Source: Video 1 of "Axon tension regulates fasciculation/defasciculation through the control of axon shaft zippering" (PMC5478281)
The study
The authors culture small explants of olfactory epithelium from embryonic day 13.5 Swiss mice on a flat surface coated with poly-L-lysine and laminin. Olfactory sensory neurons send out unbranched axons, and the authors use time-lapse imaging, micromanipulation, drugs and modelling to study how the shafts of these axons interact.

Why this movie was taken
It is part of the basic description of the axon network, and corresponds to Figure 1, recorded after about 2 days in culture. No drug is mentioned for this recording. It is a single-panel, label-free, greyscale transmitted-light view (the methods list DIC 63x or phase contrast 40x; which was used here is not stated). Lines are single axons or bundles of axons, which this imaging cannot reliably tell apart. Figure 1 also outlines an ensheathing cell, but nothing is labelled in the movie. The methods give typically one time point per minute, with 9 focal planes 1 µm apart. The printed clock runs from 00:00 to 12:10 h. Scale bar 20 µm.

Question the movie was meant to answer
Does the arrangement of the axon network change over hours in culture, and if so, how?

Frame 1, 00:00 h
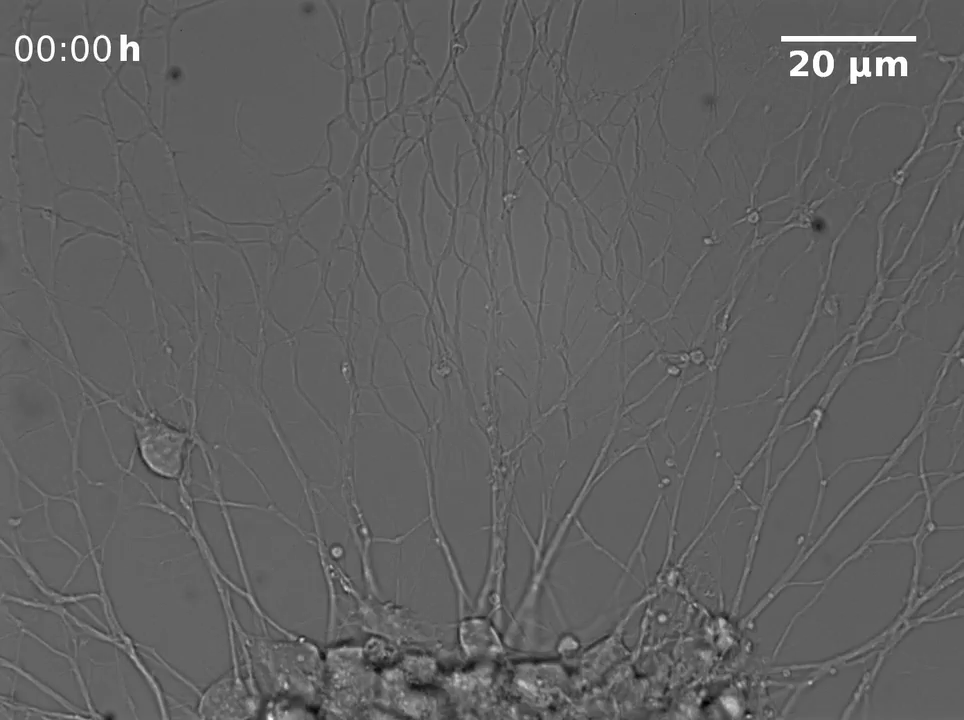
Olfactory sensory neurons in this embryonic explant have already built a dense axon network, radiating from the tissue mass at the bottom of the field over the laminin-coated surface. In the animal, such axons grow from the nasal epithelium to the olfactory bulb, gathering into fascicles accompanied by ensheathing glia. Each neuron sends out a single unbranched axon, so most Y-shaped junctions here are probably places where axons or bundles meet and run together, or part, rather than true branches.

Two influences should shape the network: adhesion, through surface molecules such as NCAM in these neurons, favours contact along the shafts, while cytoskeletal tension favours short, straight paths. Growth cone advance and pulling from the explant could also rearrange it. The movie probes whether shafts already laid down keep regrouping.

At this moment the network is only partly bundled. Near the explant, thicker, fairly straight shafts converge at acute angles, suggesting fasciculation under tension; farther out, many thin shafts enclose small polygonal spaces. A large cell body sits among the axons to the left, perhaps a migrating neuron or glial cell, and a thin, spread sheet at the explant edge could be an ensheathing cell. One frame cannot show whether junctions are moving.

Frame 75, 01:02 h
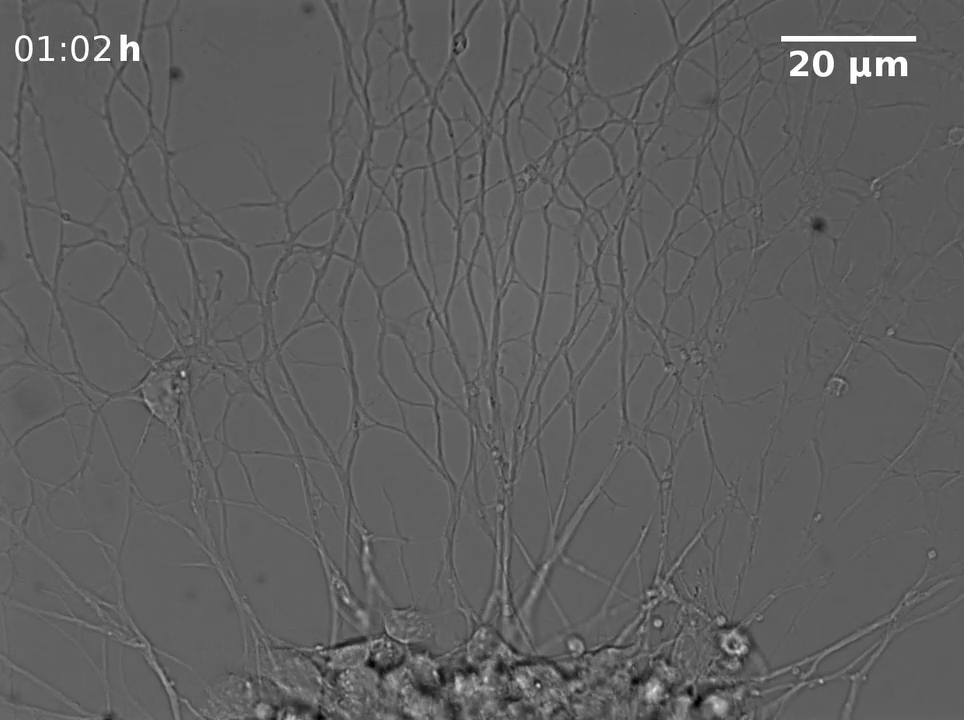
The network is already rearranging along shafts that were laid down earlier, and it does so unevenly. Near the explant, the straight outward run of the oblique bundle gives way to a three-armed junction by 00:02, which then stays almost in place for the rest of the hour, as expected where tension and adhesion roughly balance. Spontaneous zippering in such cultures typically advances at 0.2–1 µm/min [PMC4699001], too slow for so large a change in two minutes; focus shifts at the same moment, so part of this first step is probably different axons coming into view. Nearby shafts now fan into the central bundle at narrow angles, which suggests zippering, with adhesion drawing neighbours side by side. Farther out the mesh looks heavier and more polygonal, but refocusing could account for some of this, and also for the axons that fade on the right, so I would not call those retracted.

The large cell among the left axons creeps steadily outward, roughly 9 µm in the hour, while turning from smooth to angular with fine distal processes. This supports active migration along the axons, probably by a glial cell or migrating neuron, whose traction could also tug on shafts.

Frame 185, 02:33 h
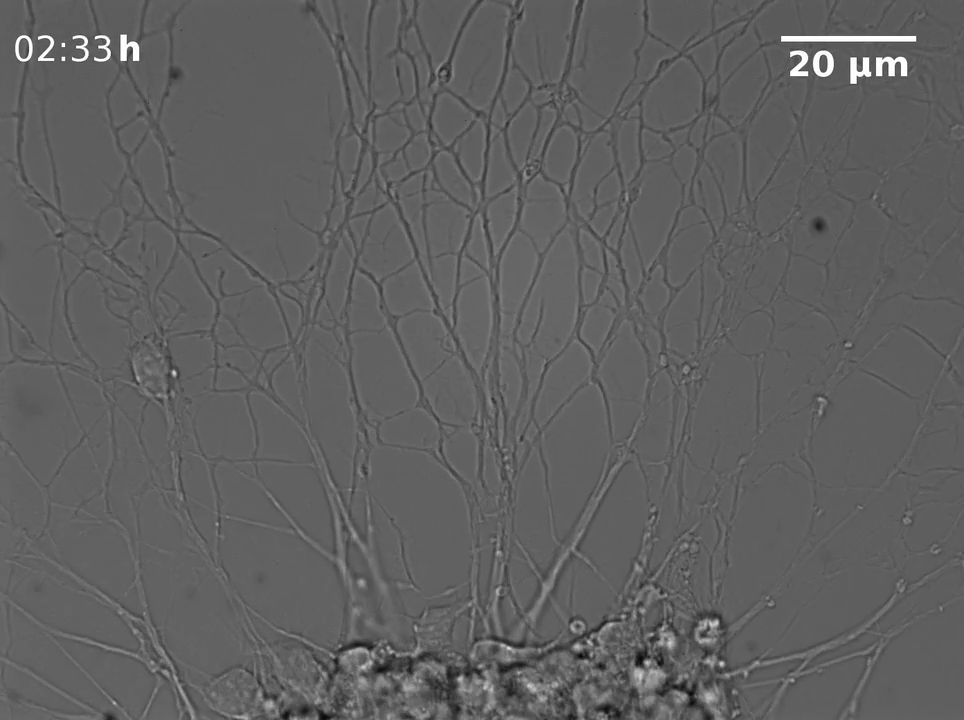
Close to the explant the network is coarsening, as shafts that were already in place regroup into fewer, straighter bundles. A bowed shaft beside the central bundle straightens and shifts about 3 µm toward it, mostly in the first half hour, then holds that course. Several thin shafts that fanned into the central bundle are no longer distinct, leaving wider gaps. To the left, shafts converge onto one broad base at the explant edge, where a soft-edged sheet suggests a spreading cell, perhaps ensheathing glia. Zippering under tension would explain this, though single merges are hard to follow and some thin axons may have retracted or gone out of focus.

Coarsening is not uniform: the distal mesh keeps many small polygons, and the oblique bundle's junction barely moves, suggesting a lasting force balance.

The large cell has nearly stopped advancing. It becomes compact and swings a few micrometres sideways and back, probably carried partly by moving axons, so the earlier steady migration did not continue.

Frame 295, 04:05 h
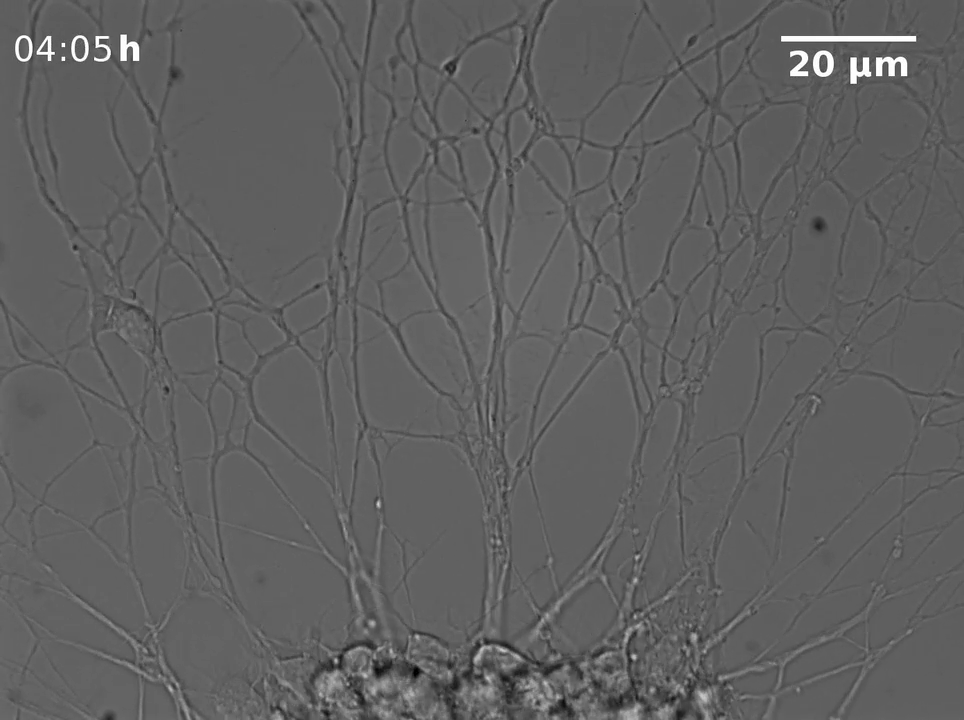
Coarsening now extends outward, and beside the explant shafts both zipper and apparently unzip. The two strands at the base of the central bundle, still separate at 03:03, draw together and form almost one shaft by 04:05, as expected if adhesion holds shafts in contact. To the left, axons straighten into steep, nearly parallel shafts, and many small distal polygons give way to fewer, larger ones.

The oblique bundle does the reverse. From about 03:20 its thick trunk bends where a thin side axon attaches; by 04:05 it divides into slimmer arms close to the explant. Changed pulling direction probably overcame adhesion there, though axons sliding or leaving could contribute. Its earlier junction is gone, so the force balance I called lasting was temporary.

The large cell resumes moving outward, about 7 µm, so its stall was only a pause. At the explant's right edge, rounded cells give way to a thin granular sheet, probably a spreading, possibly ensheathing, cell.

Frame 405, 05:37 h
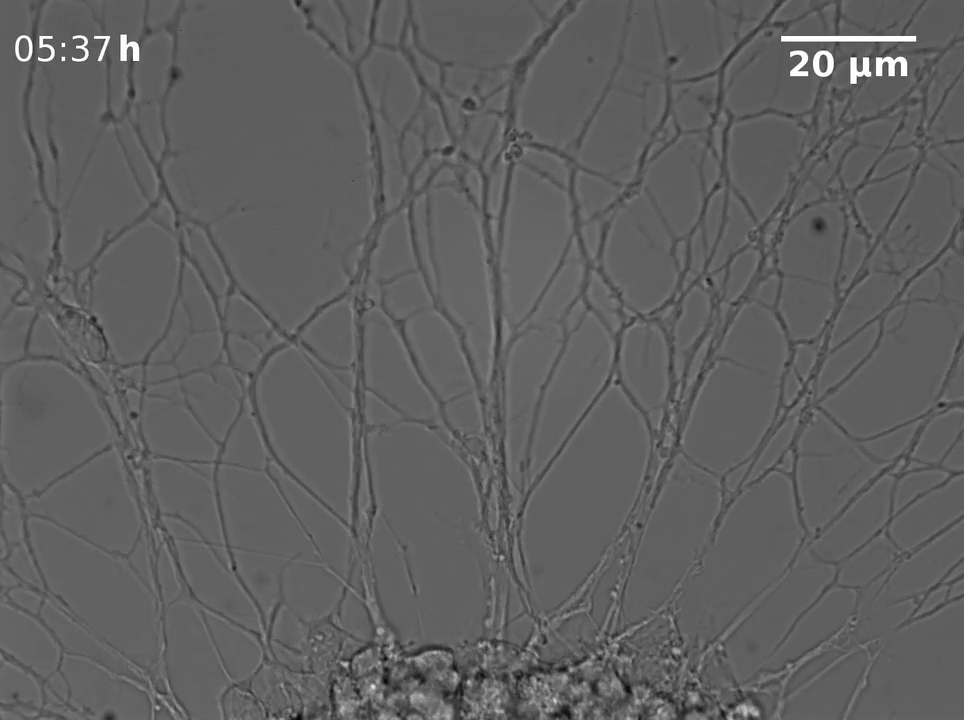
Zippering now dominates, drawing whole families of shafts into thicker bundles, yet contacts near the explant remain reversible. Left of the central bundle, two neighbouring shafts come alongside in their outer part by about 04:50. Nearer the explant a gap of about 2 µm stays open, and around 05:13–05:25 it reopens outward where a side arm from the central bundle holds one shaft, before closing again by 05:37. The loose shafts at the outer edge of the oblique bundle also gather into one straight bundle, mostly by 05:07, as expected if adhesion pulls neighbours together while tension keeps them straight.

On the central bundle's side toward the oblique bundle, contact is lost. A shaft that ran along its flank stands free over about 10 µm by 05:00. A thin thread that already linked the same fork to the oblique bundle's foot then swings inward, mostly between 05:13 and 05:30, and lies close beside the freed shaft, so the two form a separate route to that foot. A changed pull from the shifting explant edge may have peeled the shaft off.

The large cell moves about 7 µm sideways, away from the central bundle, and elongates along a consolidating left bundle. It was probably carried partly by the moving axons, though its own traction could help shift them.

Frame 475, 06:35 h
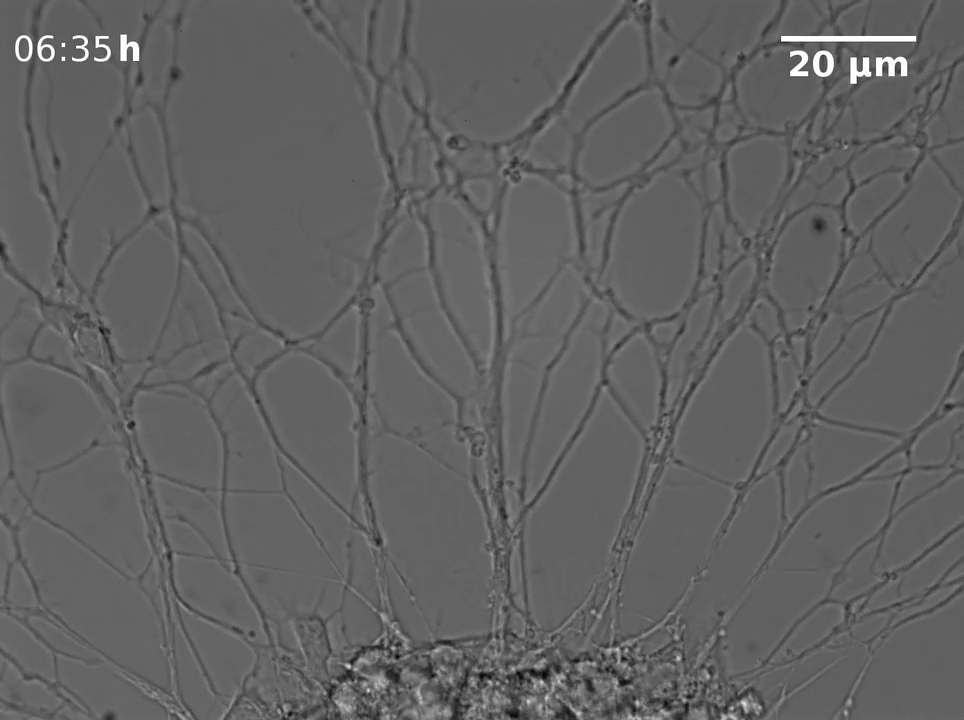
The zippering front has moved outward, into the mesh beyond the central bundle. A side arm linking the central region to the bundle on its left meets that bundle about 6 µm farther along, mostly by 06:07, while the bundle itself bends toward the arm. That is expected when adhesion lengthens the shared stretch and the arm's tension pulls sideways. Thin shafts above then clear into a low, connected band, leaving one large open polygon. Its thick oblique border swings outward, mainly after 06:07, as attached cell debris or small bodies shift a few micrometres toward the explant. Inward pull and loss of crossing contacts could both contribute; axon retraction cannot be excluded.

Nearer the explant, the pair left of the central bundle now looks like one shaft that splits only near its foot. The strand peeled from the central bundle swings back beside it but stays separate, so adhesion has not fully resealed them. The large cell becomes more compact with almost no net travel, so network remodelling here continues without its migration.

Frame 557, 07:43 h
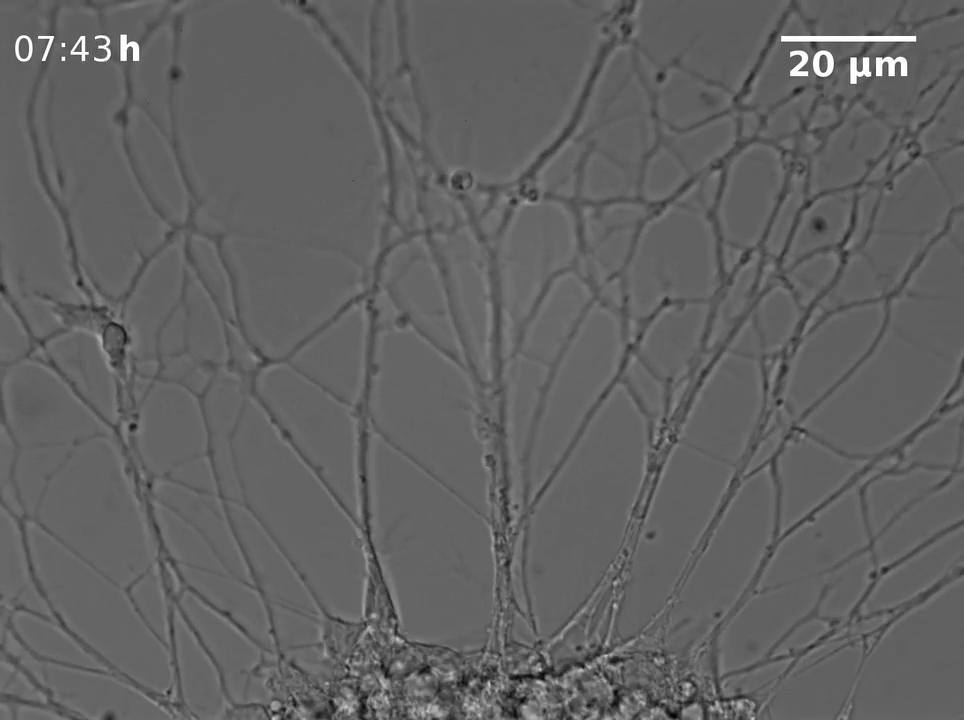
The foot of the bundle left of the central bundle is now being remodelled, probably by cells as well as by adhesion. At 06:35 this bundle frayed into several strands beside a small, thin cell at the explant edge. That cell spreads toward the bundle into a broader sheet by about 07:20 and then stays beside the foot. A second, sharp-edged body appears at the foot on the side toward the central bundle by 07:05; between about 07:20 and 07:38 a tapered mass rises from there, extending roughly 13 µm up the shaft and obscuring the strands. An ensheathing cell climbing onto the axons would fit, but a migrating neuron or axons gathering at their base could look similar.

Tension is also evident: the bowed shaft farther left straightens, mostly between 07:10 and 07:32, while a thin crossing thread that kinked a neighbouring axon fades. Loss of that side contact may have released it. Beyond the central bundle, the low band and its attached bodies move another 4–6 µm toward the explant, enlarging the open polygon.

The large cell contracts into a compact body that shifts about 4 µm toward the central bundle, leaving a process on its opposite side.

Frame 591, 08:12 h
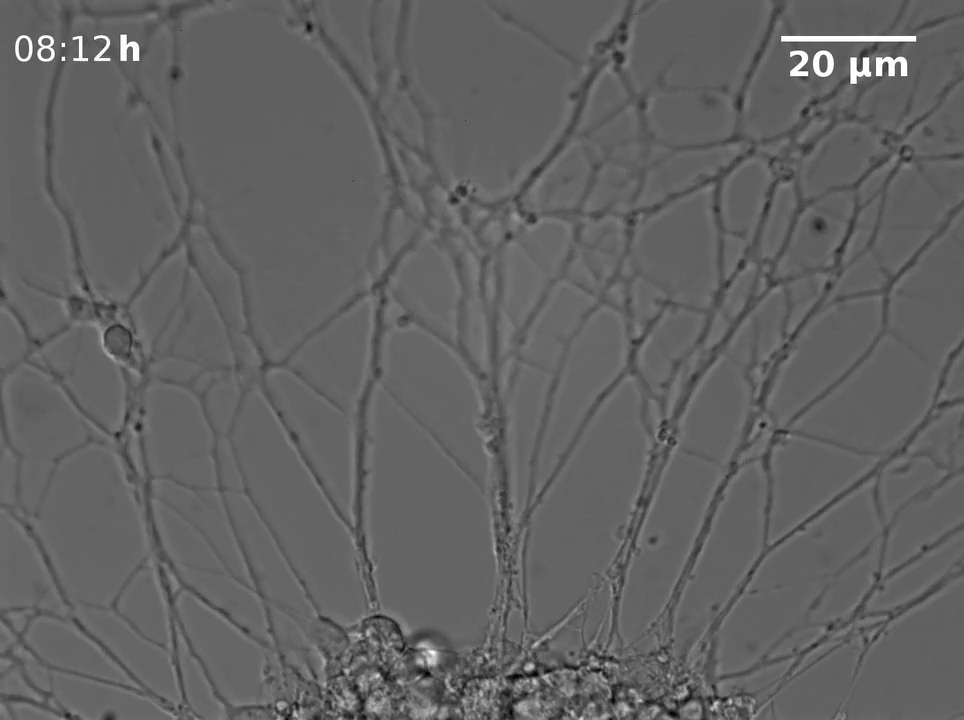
The cell at the foot of the bundle left of the central bundle now withdraws, so its climb up the axons was brief. Its tapered mass shortens from about 07:48; by 07:58 the tip has dropped about 10 µm and the cell is a rounded dome at the explant edge. Such fast rounding, about 1 µm/min, suggests loss of grip on the axons and cortical contraction, and it argues against stable ensheathment. A highly refractile round body appears beside the dome by 08:03; it could be a detaching, blebbing or dying cell, or one rounding for division.

The uncovered axons run as one slim, straight shaft almost to the explant, where strands had frayed before, so adhesion probably closed them together once the cell left the gap. At the oblique bundle's foot, by contrast, strands stay splayed and linked by a fine web.

The band beyond the central bundle is still drawn inward, by up to 4 µm. The large cell becomes rounder and its process shortens, without net travel.

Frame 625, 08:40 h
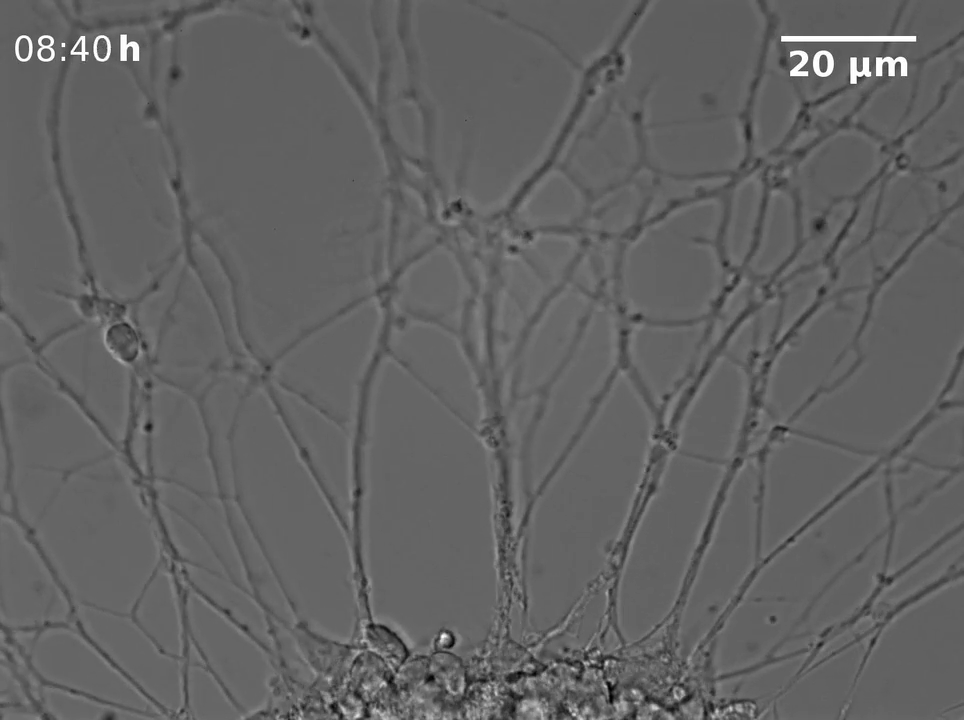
Zippering continues in the distal mesh while the disturbed cells at the explant edge settle or break up. Beyond the oblique bundle's side arm, two shafts draw together above their junction, mostly by 08:27, so the fork moves about 6 µm outward. Thin crossing threads there disappear, leaving one rounded polygon. Probably adhesion lengthens the shared stretch while tension shortens the remaining sides, though some axons may have retracted. The band beyond the central bundle creeps another 2–3 µm toward the explant.

At the oblique bundle's foot, the fine web clears and the splayed strands gather into fewer, cleaner arms, so adhesion is now also acting where it had seemed stalled.

The refractile body breaks into small pieces around 08:30, and only a body about 3 µm wide remains by 08:40. This favours blebbing or a dying cell over division. The neighbouring dome becomes a smooth, oval cell that stays at the bundle's foot without climbing again. The large cell barely moves.

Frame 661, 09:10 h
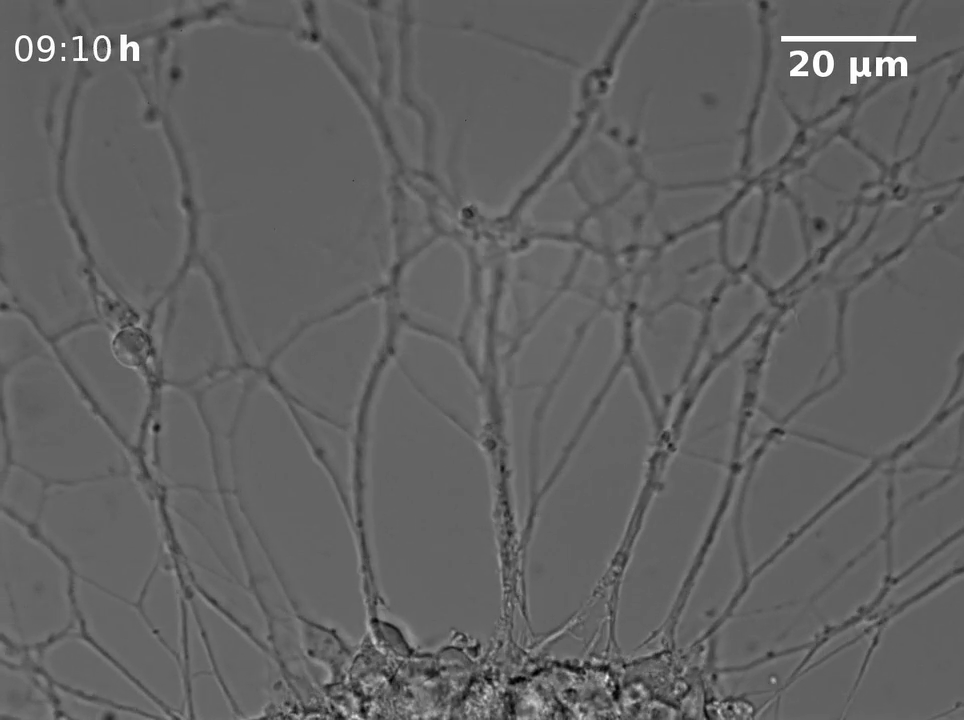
The distal mesh is still zippering, and the bundles beside the explant now drive it. The oblique bundle and its outer neighbour, separate there at 08:40, are drawn to a common node, mostly between 08:55 and 09:05. In the same period a fork on the adjoining distal shaft shifts about 5 µm toward this node, after its zigzag lower arm first straightens. Tension pulling shafts sideways, with adhesion holding them once they meet, would explain this sequence.

The rounded polygon I described at 08:40 was short-lived: its taut lower side kinks by 09:00 and then fades, so that contact probably lost tension, though axon loss or defocus could contribute.

The inward creep of the band beyond the central bundle has nearly stopped, suggesting a temporary balance. The refractile body collapses by 08:50, leaving an irregular, bleb-like edge, which fits a dying or blebbing cell. The large cell rounds up while moving only 1–2 µm, so it is unlikely to be driving these distal changes.

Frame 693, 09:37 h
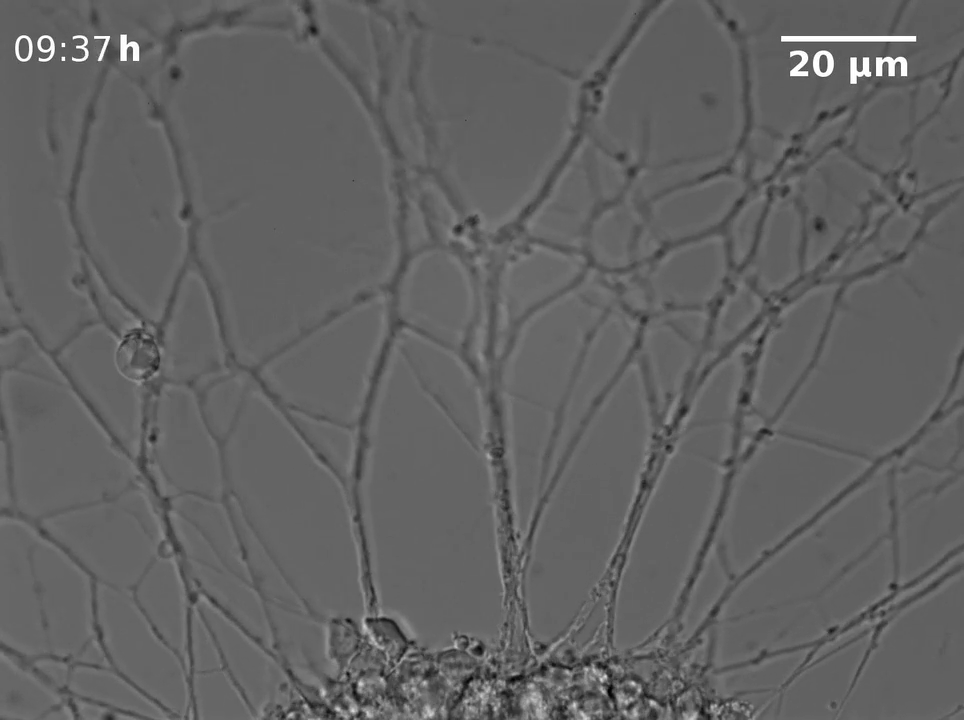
The distal mesh keeps coarsening, but it does so by unzipping as well as by zippering. Where a shaft running toward the central bundle's base and one running toward the oblique bundle share a short stem, their fork moves about 5 µm outward, mostly between 09:20 and 09:27, so the stem shortens. Probably the diverging pull of the two arms outweighs adhesion along it. Nearby, a shaft beside the oblique bundle joins the narrow loop beyond it by about 09:20, and the loop becomes a triangle on a short stem. Thin threads between these junctions then clear, leaving one well-bounded polygon; merging, retraction or defocus could each remove them. Outside the oblique bundle, a zigzag shaft becomes nearly straight, as expected for an axon under tension.

At the explant edge, the oval cell turns angular and a second flat cell emerges beside it, so the edge is still active. The large cell loses its granular process and swells, from about 5 µm across at 09:23 to nearly 7 µm at 09:37, while moving only 1–2 µm. It is now almost spherical, with a clear margin on one side and its dark contents pushed to the other. Such swelling points to failing volume control, perhaps early death, more than to simple detachment or rounding for division.

